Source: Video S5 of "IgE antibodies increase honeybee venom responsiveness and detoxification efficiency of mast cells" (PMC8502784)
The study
The authors activate cultured mouse or human mast cells, collect the fluid containing what they release, mix it with honeybee venom, and test the mixture on fibroblasts. Heparin and proteases released by the mast cells are tested with protamine (a heparin antagonist) or protease inhibitor.

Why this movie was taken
It is one condition in a set of venom toxicity tests. Mouse 3T3 fibroblasts in a chamber slide are loaded with Fluo-4 (green, calcium dye). To-Pro-3 (turquoise) marks nuclei of dead cells. Here the venom was probably pre-mixed with supernatant of mouse mast cells sensitised with serum from venom-immunised mice and activated by venom for 1 h, with no inhibitor added. Single-panel confocal fluorescence; recording began immediately after the mixture was added. Printed clock 0 to 59 min; scale bar 50 µm.

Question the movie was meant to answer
What happens to the fibroblasts' Fluo-4 signal and viability over an hour with this venom mixture?

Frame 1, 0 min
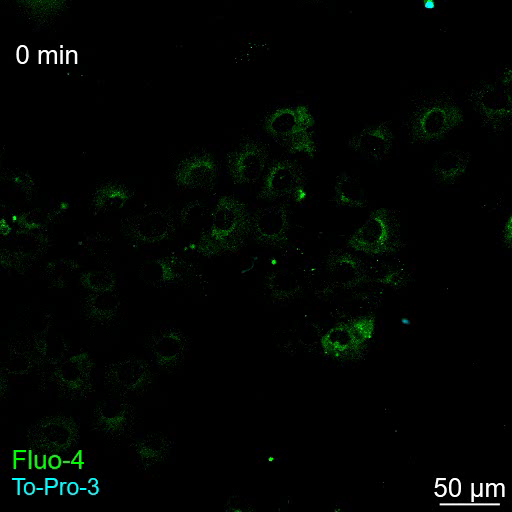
These 3T3 fibroblasts hold cytosolic calcium near 100 nM against millimolar calcium outside, a gradient that depends on an intact plasma membrane and on pumps that expel calcium or store it in the ER. Bee venom attacks that barrier: from other work, melittin inserts into lipid bilayers and makes them leaky, and phospholipase A2 cleaves the phospholipids, so calcium floods in and cells can die. Activated mast cells release heparin, which is highly negatively charged and could bind cationic melittin, and proteases that could cut venom peptides. If this is the presumed mixture without inhibitor, the experiment asks whether those products spare the fibroblasts. Fluo-4 brightens when it binds calcium; To-Pro-3 reaches DNA only once the membrane fails.

At 0 min the fibroblasts look mostly at rest and intact. Their Fluo-4 signal is weak and gathers in rings and crescents around dark nuclei, probably because some dye sits in the ER and other organelles, and none of these nuclei carries To-Pro-3. A neighbouring pair of cells below the main group is brighter and granular, which could mean higher calcium, heavier dye loading or earlier stress. The few compact To-Pro-3-positive bodies, already present as recording begins, are probably pre-existing dead cells or remnants.

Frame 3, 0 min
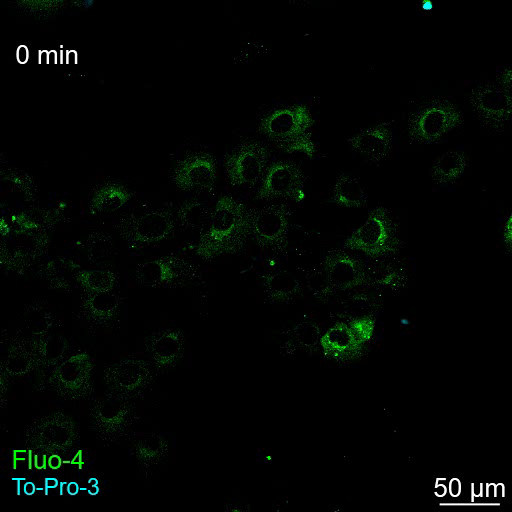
The fibroblasts are still holding their calcium gradient and their membranes in these first moments, still within the clock's first minute. Fluo-4 stays perinuclear in nearly every cell, with dark nuclei, and no whole cell lights up. The fibroblast nuclei also still exclude To-Pro-3, and that is the stronger sign: in the companion movie that is probably venom alone, many nuclei already take up To-Pro-3 within the same minute, without a clear whole-cell Fluo-4 surge first.

Most cells look about a third brighter, with crisper nuclear outlines, including the granular pair. Because this came after a slight dimming, is shared by cells across the field, and coincides with a dimmer To-Pro-3-positive remnant beside the pair, a small focus shift is the likelier cause, though a slight early calcium rise cannot be excluded. The intact membranes do not yet show that mast cell products neutralised the venom: the mixture may still be reaching the cells, and toxin needs time to build up in membranes.

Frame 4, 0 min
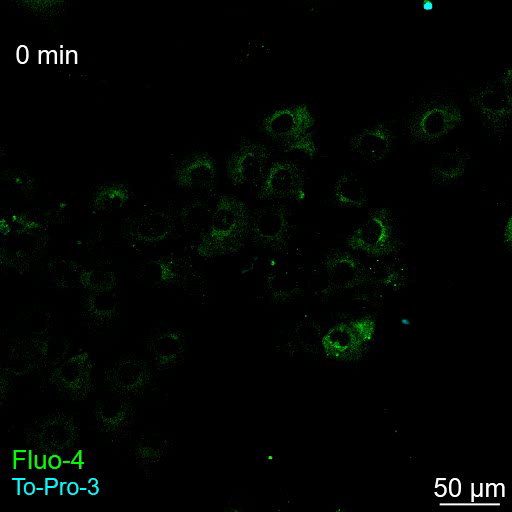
The fibroblasts still show no calcium surge and no loss of membrane integrity within the clock's first minute. Fluo-4 remains perinuclear and is dimmer in most cells than a moment ago. Dimming by itself does not argue against venom, because in the companion movie that is probably venom alone, Fluo-4 also falls while the nuclei fill with To-Pro-3. Here, however, the dimming only returns the cells to their starting level and no nucleus fills, so a small focus change explains it better than dye loss or calcium being pumped out everywhere at once. This also weakens the possibility of an early calcium rise raised in the last note.

The granular pair stays brighter than its neighbours but has not climbed further, and its calcium state has not spread to adjacent cells. No fibroblast nucleus has taken up To-Pro-3; the label is confined to the small bodies and fragments lying outside the intact cells. Calcium pumps are probably still keeping up with any small leak, but that could reflect neutralised venom or simply too little exposure time.

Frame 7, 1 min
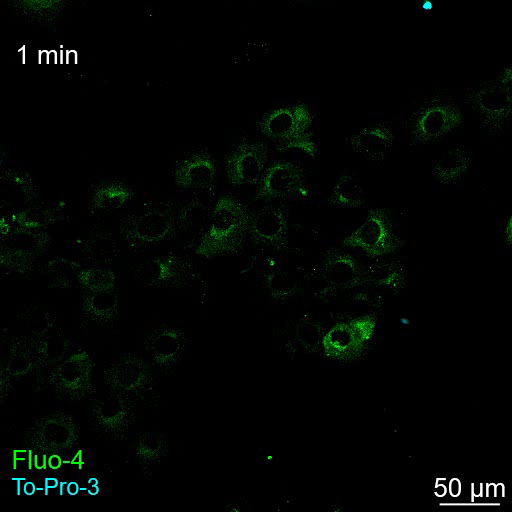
The fibroblasts are still holding cytosolic calcium low at 1 min, with no visible response to the mixture. Free Fluo-4 is small enough to pass through nuclear pores, so a cytosolic calcium surge should brighten the nucleus too. The nuclei instead stay dark inside perinuclear rings, which fits low calcium in both compartments and a resting signal that comes largely from organelle-trapped dye. Many cells are slightly brighter and crisper than before, but this is a gradual, shared change within the earlier focus fluctuation, so it is not good evidence of calcium entry.

The granular pair remains the brightest without its nuclei filling, and To-Pro-3 still marks no fibroblast nucleus. In the companion movie that is probably venom alone, most nuclei already carry To-Pro-3 by this time. The quiet first minute therefore argues clearly against immediate, massive permeabilisation like that, but cannot separate lasting neutralisation from a merely slowed attack.

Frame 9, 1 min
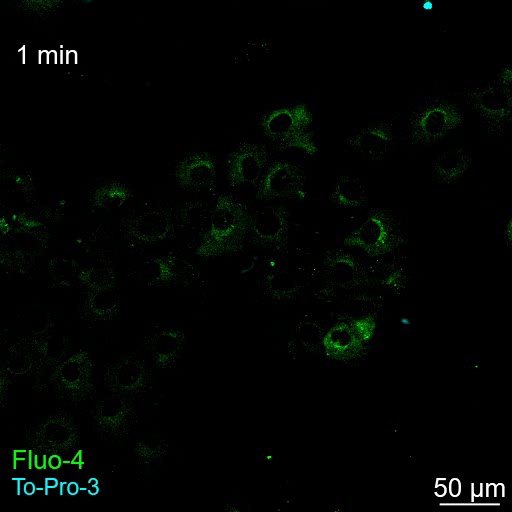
The fibroblasts still keep calcium low and their membranes closed to To-Pro-3, so there is no sign of venom injury during this part of the second minute. Fluo-4 has faded in most cells, including the granular pair, which remains the brightest, and the nuclei stay dark inside their perinuclear rings.

Dimming alone could mean that dye is escaping through damaged membranes. In the companion movie that is probably venom alone, Fluo-4 does fall in this way, with no obvious whole-cell surge beforehand, but nearly all the nuclei fill with To-Pro-3 as it happens. Here no nucleus fills, so focus drift, perhaps with some bleaching, is more likely. The fading is most evident in the faintest cells, away from the main group. That would fit a slightly tilted focal plane, or simply weak cells dropping nearer the detection floor; both are guesses.

The cells therefore remain at baseline, and the frames still cannot tell neutralised venom from a delayed effect.

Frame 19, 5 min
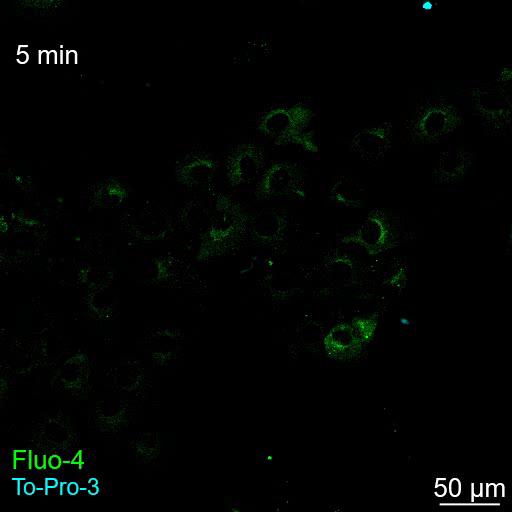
The fibroblasts keep their calcium barrier working through 5 min, which makes fast, massive membrane lysis by this mixture less likely. No cell shows a sustained Fluo-4 rise, the nuclei stay dark, and no fibroblast nucleus gains To-Pro-3. The cells also keep their spread outlines without obvious swelling, rounding or blebbing, so their volume control and adhesion appear intact. Brief calcium spikes between frames could still be missed.

Fluo-4 is somewhat weaker in most cells, though it wavers from frame to frame, while perinuclear crescents persist in several. Besides focus drift and bleaching, living fibroblasts may be exporting cytosolic dye through organic anion transporters, leaving organelle-trapped dye behind; this is a guess. The granular pair remains brightest without progressing to death, which weakens the idea that it was an early venom casualty.

Slow delivery is now a poorer explanation. Heparin or proteases may be restraining the venom, but a weak dose or later injury remains possible.

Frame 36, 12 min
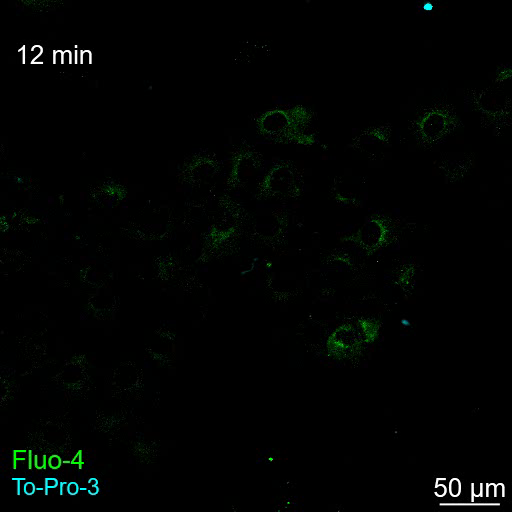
The fibroblasts are still keeping calcium out and their membranes sealed at 12 min, with no venom response over these seven minutes. Fluo-4 weakens by roughly a quarter while wavering, the nuclei stay dark, and no fibroblast nucleus gains To-Pro-3. The granular pair dims too, so its brighter signal was more likely heavier dye loading or a stable difference in calcium than progressive injury.

The cells also behave as living, attached, crawling cells. The uppermost bright fibroblast draws out its trailing process until, at about 10 min, the thinned tip parts from it and stays behind as a small Fluo-4-positive fragment, while the rest of the process rounds back toward the body. Migrating fibroblasts in culture commonly leave such pieces when a rear adhesion holds longer than the tail. A granular cell above the bright pair meanwhile crawls about 7 µm outward, without rounding or blebbing. Both need working actomyosin and ATP, so these cells are unlikely to be badly permeabilised.

The longer quiet period also makes a slower attack, such as phospholipase A2 gradually weakening the membrane, somewhat less likely, but does not exclude it. Heparin binding melittin, or proteases cutting it, would fit sustained protection; only matched venom-alone and inhibitor conditions could show which product protects.

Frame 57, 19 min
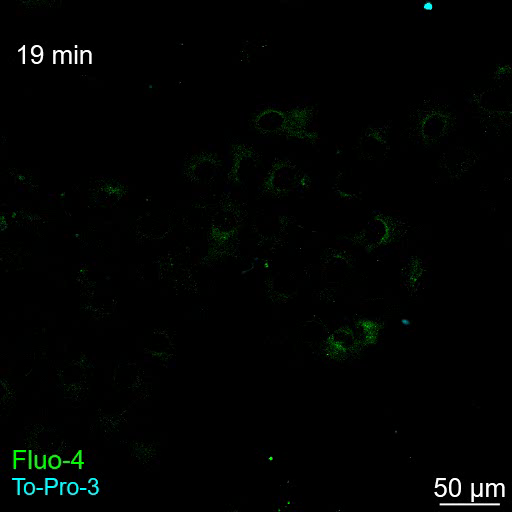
The fibroblasts remain alive and are slowly moving, with calcium still low and membranes sealed at 19 min. The uppermost bright fibroblast's nucleus shifts a few micrometres away from its trailing process, which keeps shortening while the detached tail fragment ends up about 12 µm further off; the granular cell above the bright pair moves several micrometres the opposite way. The To-Pro-3-positive remnants stay put, so this is not stage drift, which strengthens the earlier reading of active remodelling. Crawling of this kind depends on actomyosin, ATP and regulated adhesion, which heavily permeabilised cells would struggle to sustain.

A small Fluo-4-positive body has sat at the edge of one central fibroblast since recording began, varying in size. At 17–19 min it opens repeatedly into a ring of granules less than 10 µm across and shrinks back between frames. It could be a small round cell or cell fragment rocking through focus, or a vesicle cluster; the neighbouring cell keeps a dark nucleus without To-Pro-3, so local lysis is unlikely.

Fluo-4 fades by about another quarter, probably through bleaching, dye export or focus drift.

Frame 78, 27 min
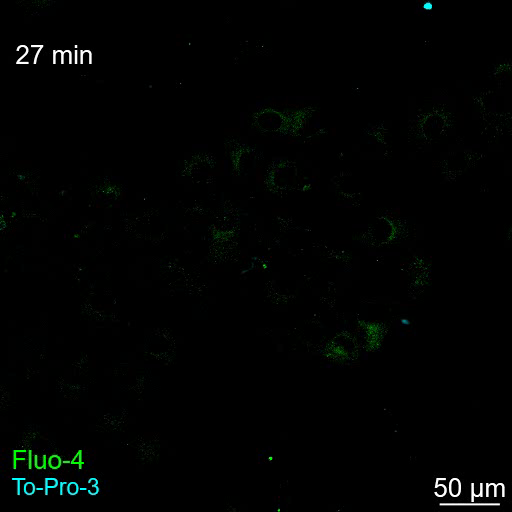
The fibroblasts remain sealed and motile at 27 min, with no delayed calcium surge or death. The granular cell above the bright pair keeps crawling the same way, about 4–5 µm in eight minutes, a plausible fibroblast speed. The pair member nearest it also shifts several micrometres and draws out into a wedge, while the To-Pro-3-positive remnants stay fixed. Persistent direction suggests that adhesion turnover and actomyosin still work, so sublethal injury severe enough to stop movement is unlikely in these cells.

Fluo-4 keeps fading gradually without a preceding surge, probably from bleaching or dye export. In the faintest cells, a small calcium rise could now be missed, so the absence of To-Pro-3 from fibroblast nuclei carries more weight there.

The granular body beside the central fibroblast opens into a ring again around 22–26 min before shrinking. Its repeated opening and closing in one place fits a tethered fragment or small cell rocking through focus better than a bleb, which usually comes and goes within minutes.

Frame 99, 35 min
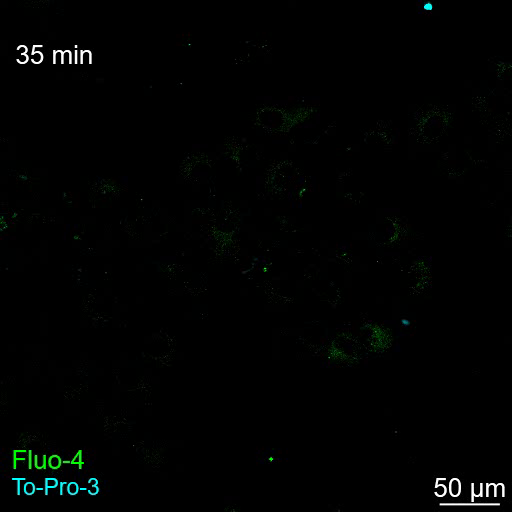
The fibroblasts stay sealed and keep remodelling through 35 min, with no delayed calcium surge or new death. Fluo-4 still sits around dark nuclei and no fibroblast nucleus gains To-Pro-3. The wedge-shaped member of the bright pair broadens and rounds its outline, with a darker region that is probably its nucleus coming into view, and shifts its cytoplasm about 5 µm away from its partner. The partner's nucleus stays within about 2 µm of its place, so the gap between the two cells widens, while the granular cell above moves only a few micrometres in its earlier direction. The change from wedge to fuller outline, without swelling or To-Pro-3 entry, fits ordinary protrusion and retraction better than injury, although a focus change could contribute.

Fluo-4 wavers but is weaker overall, again without a preceding surge, so bleaching or dye export remains likely and small calcium rises are harder to detect.

The granules beside the central fibroblast now form a short curved strand about 5 µm from their earlier position. A bleb usually retracts within minutes, so this persistence favours a tethered fragment or vesicle cluster.

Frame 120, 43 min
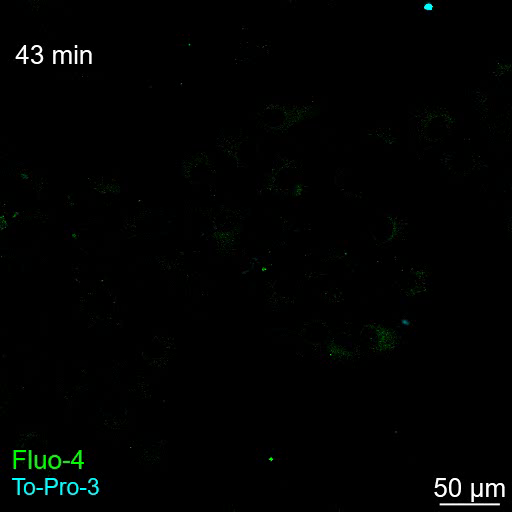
The fibroblasts remain sealed at 43 min: Fluo-4 still outlines dark nuclei, no fibroblast nucleus gains To-Pro-3, and no cell shows a calcium surge. Some still seem to be remodelling. The upper member of the bright pair shifts its Fluo-4-rich cytoplasm about 5 µm away from its partner, while the partner's ring dims to a crescent on its far side. The shift against fixed To-Pro-3 remnants fits continued crawling or reshaping, whereas the lost ring could be nothing more than a focus change. The uppermost fibroblast's nucleus drifts back only a micrometre or two.

The granule strand beside the central fibroblast collapses into a compact patch a few micrometres nearer the cell around 39–40 min, then stays there. Such folding without dispersal keeps a tethered fragment or vesicle cluster likely.

Fluo-4 is fainter in most cells, so sustained membrane exclusion of To-Pro-3 is now the stronger evidence for survival, while small calcium rises could be missed.

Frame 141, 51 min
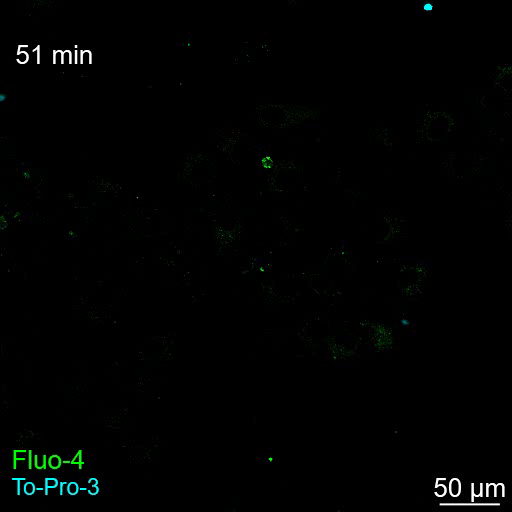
The fibroblasts remain sealed at 51 min: the visible nuclei stay dark and none gains To-Pro-3. One fibroblast cut by the edge of the field brightens about twofold in Fluo-4 twice at 45–46 min, each time for less than a minute, then returns to its earlier level with a dark nucleus and no To-Pro-3. Its neighbours do not brighten, so this could be a pair of brief calcium transients, which healthy fibroblasts can make, or the cell shifting in depth. It is not the lasting rise expected of lysis. The other cells fade further, including the uppermost fibroblast, probably by bleaching or dye export.

A compact To-Pro-3-positive body appears at the edge of the field at 44 min and shifts about 20 µm within a minute before settling near the border. It is smaller than the fibroblast nuclei and has no visible live precursor, so it is probably a floating dead remnant, though death of a cell just outside view cannot be excluded.

The granule patch leaves the central fibroblast's flank at 46 min, and a similar cluster lies about 40 µm away by 47 min, becoming a ring roughly 10 µm across by 49 min. If it is the same body, it moved much faster than a fibroblast crawls and was only loosely attached. A rolling cell fragment or small round cell is likely; the fibroblast beside it stays intact.

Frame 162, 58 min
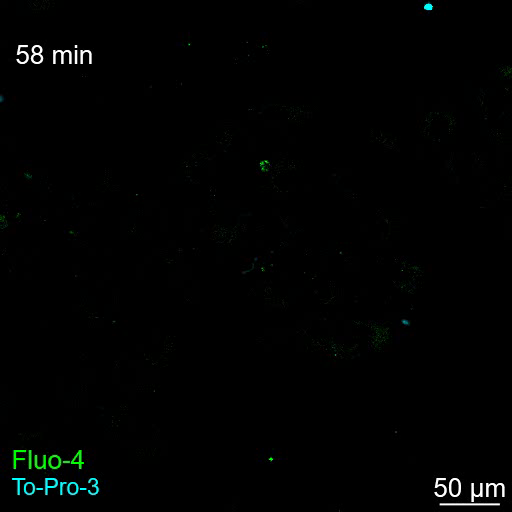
The fibroblasts reach 58 min with no sign of delayed lysis: none shows a calcium surge, the nuclei that can still be made out are dark, and none gains To-Pro-3. Fluo-4 dims again, most clearly in the uppermost fibroblast and the bright pair. Near the end, a To-Pro-3-positive remnant beside the pair and a thin labelled thread among the central cells become clearer, so focus probably adds to bleaching or dye export. The thread is far too narrow for a nucleus and could be extracellular DNA or debris.

The granular ring stays beside the same fibroblast, moving only about 4 µm as its granules become less evenly arranged. It may have settled or loosely adhered, and its neighbour shows no injury.

Membranes that stay closed for nearly an hour fit venom neutralised by heparin or proteases, but this movie alone cannot establish that or identify the protective product. Many cells are now too faint to exclude small calcium rises.

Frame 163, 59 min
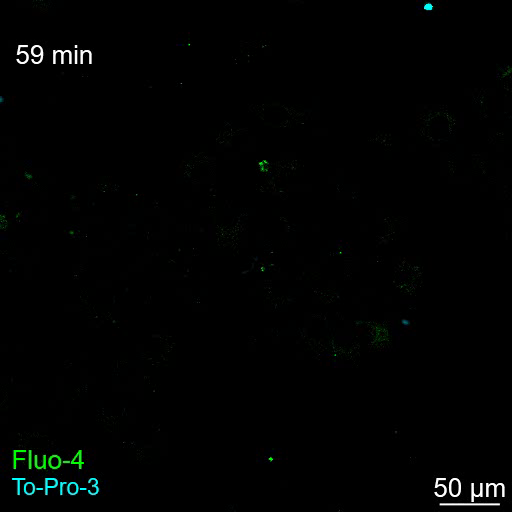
The fibroblasts end the hour as they began it, with no calcium surge and no detectable To-Pro-3 in any fibroblast nucleus; nothing meaningful changes in this last minute. Several perinuclear Fluo-4 rings are marginally clearer, while the To-Pro-3-positive thread and the remnant beside the bright pair fade again. These opposite small changes fit a focus wobble rather than calcium entry or death, and the granular ring stays beside its uninjured neighbour.

Over the whole recording, the cells kept To-Pro-3 out and some kept reshaping, so membrane, energy supply and adhesion probably stayed functional. If this is the presumed mixture, heparin holding melittin in complexes or proteases cutting it could explain the lack of lysis. Companion movies of the same format support this. In the one that is probably venom alone, most nuclei are labelled within a minute. In those that are probably protamine and protease inhibitor, nuclei label abruptly from about 20 min and gradually over the hour. Late calcium is the weaker evidence: without a closing ionophore test, the faded Fluo-4 may no longer report small rises.

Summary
A fibroblast survives by keeping cytosolic calcium far below the outside level, using an intact membrane and calcium pumps. Melittin and phospholipase A2 in venom are known to breach that membrane. Activated mast cells could counter them: heparin can bind cationic melittin, and proteases can cut venom peptides.

In the first minute the cells wavered in Fluo-4 but kept perinuclear rings around dark nuclei, without a surge. From 5 to 59 min Fluo-4 faded by a fifth to a third every eight minutes or so, until many cells were barely visible. Only one fibroblast, at the edge of the field, brightened briefly, twice at 45–46 min, and recovered. No fibroblast nucleus visibly gained To-Pro-3; labelled remnants were mostly present from the start, and one more drifted in at the field edge at 44 min.

Several cells crawled or reshaped, clearly between 1 and 19 min and still around 43 min. One stretched its trailing process until the tip parted at about 10 min, so actomyosin, energy supply and adhesion probably kept working. The movie fits neutralised venom, but shows neither the venom, heparin nor proteases.

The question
With this mixture, Fluo-4 shows no sustained rise and declines over the hour, and no fibroblast in view shows To-Pro-3 evidence of death. The frames at 0, 1, 19, 43 and 59 min show this.

The movie answers viability clearly. In companion movies of the same format, the probable venom-alone condition labels most nuclei within a minute. The probable protamine condition labels them from about 20 min and the probable protease-inhibitor one gradually from about 10 min. Their order and shared format make this most likely the mouse mast cell mixture without inhibitor, but the identities are inferred. If they are right, both heparin and proteases contribute to protection. Heparin binding alone need not detoxify melittin, since in one study the complexes stayed toxic to cells (PMC4372375). Supernatant from unactivated mast cells and inhibitors without venom would still be needed.

Calcium is answered only partly: brief spikes could fall between frames and small late rises could be missed in faded cells. In the probable venom-alone movie Fluo-4 falls as nuclei label, with no clear whole-cell surge, so To-Pro-3 is the better readout of lysis.

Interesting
The fibroblasts lose most of their Fluo-4 while an isolated speck below them stays bright through 59 min, so bleaching alone may not explain the fade and living cells may be exporting dye. Confidence is low, because the speck is saturated and also carries signal in the To-Pro-3 channel. The probable inhibitor companions lose Fluo-4 similarly before their cells die, so the fade is not specific to this mixture. Probenecid, a transporter blocker, and a closing ionophore pulse would test it.

The granular cell above the bright pair moves about 18 µm by 19 min, then slows and partly returns, while the uppermost fibroblast's nucleus shifts about 10 µm and partly returns. Early mobilisation by mast cell products is possible; ordinary crawling is likelier. Confidence in the movement is good, in its cause low. Tracking cells in plain medium and in supernatant without venom would separate these.

The granular body beside a central fibroblast is there from the start, opens into a ring at times, and apparently relocates about 40 µm at 46–47 min, too fast for fibroblast crawling. It could be a carried-over mast cell fragment or local debris; confidence is low. Labelling mast cells beforehand, or filtering the supernatant, would distinguish them.

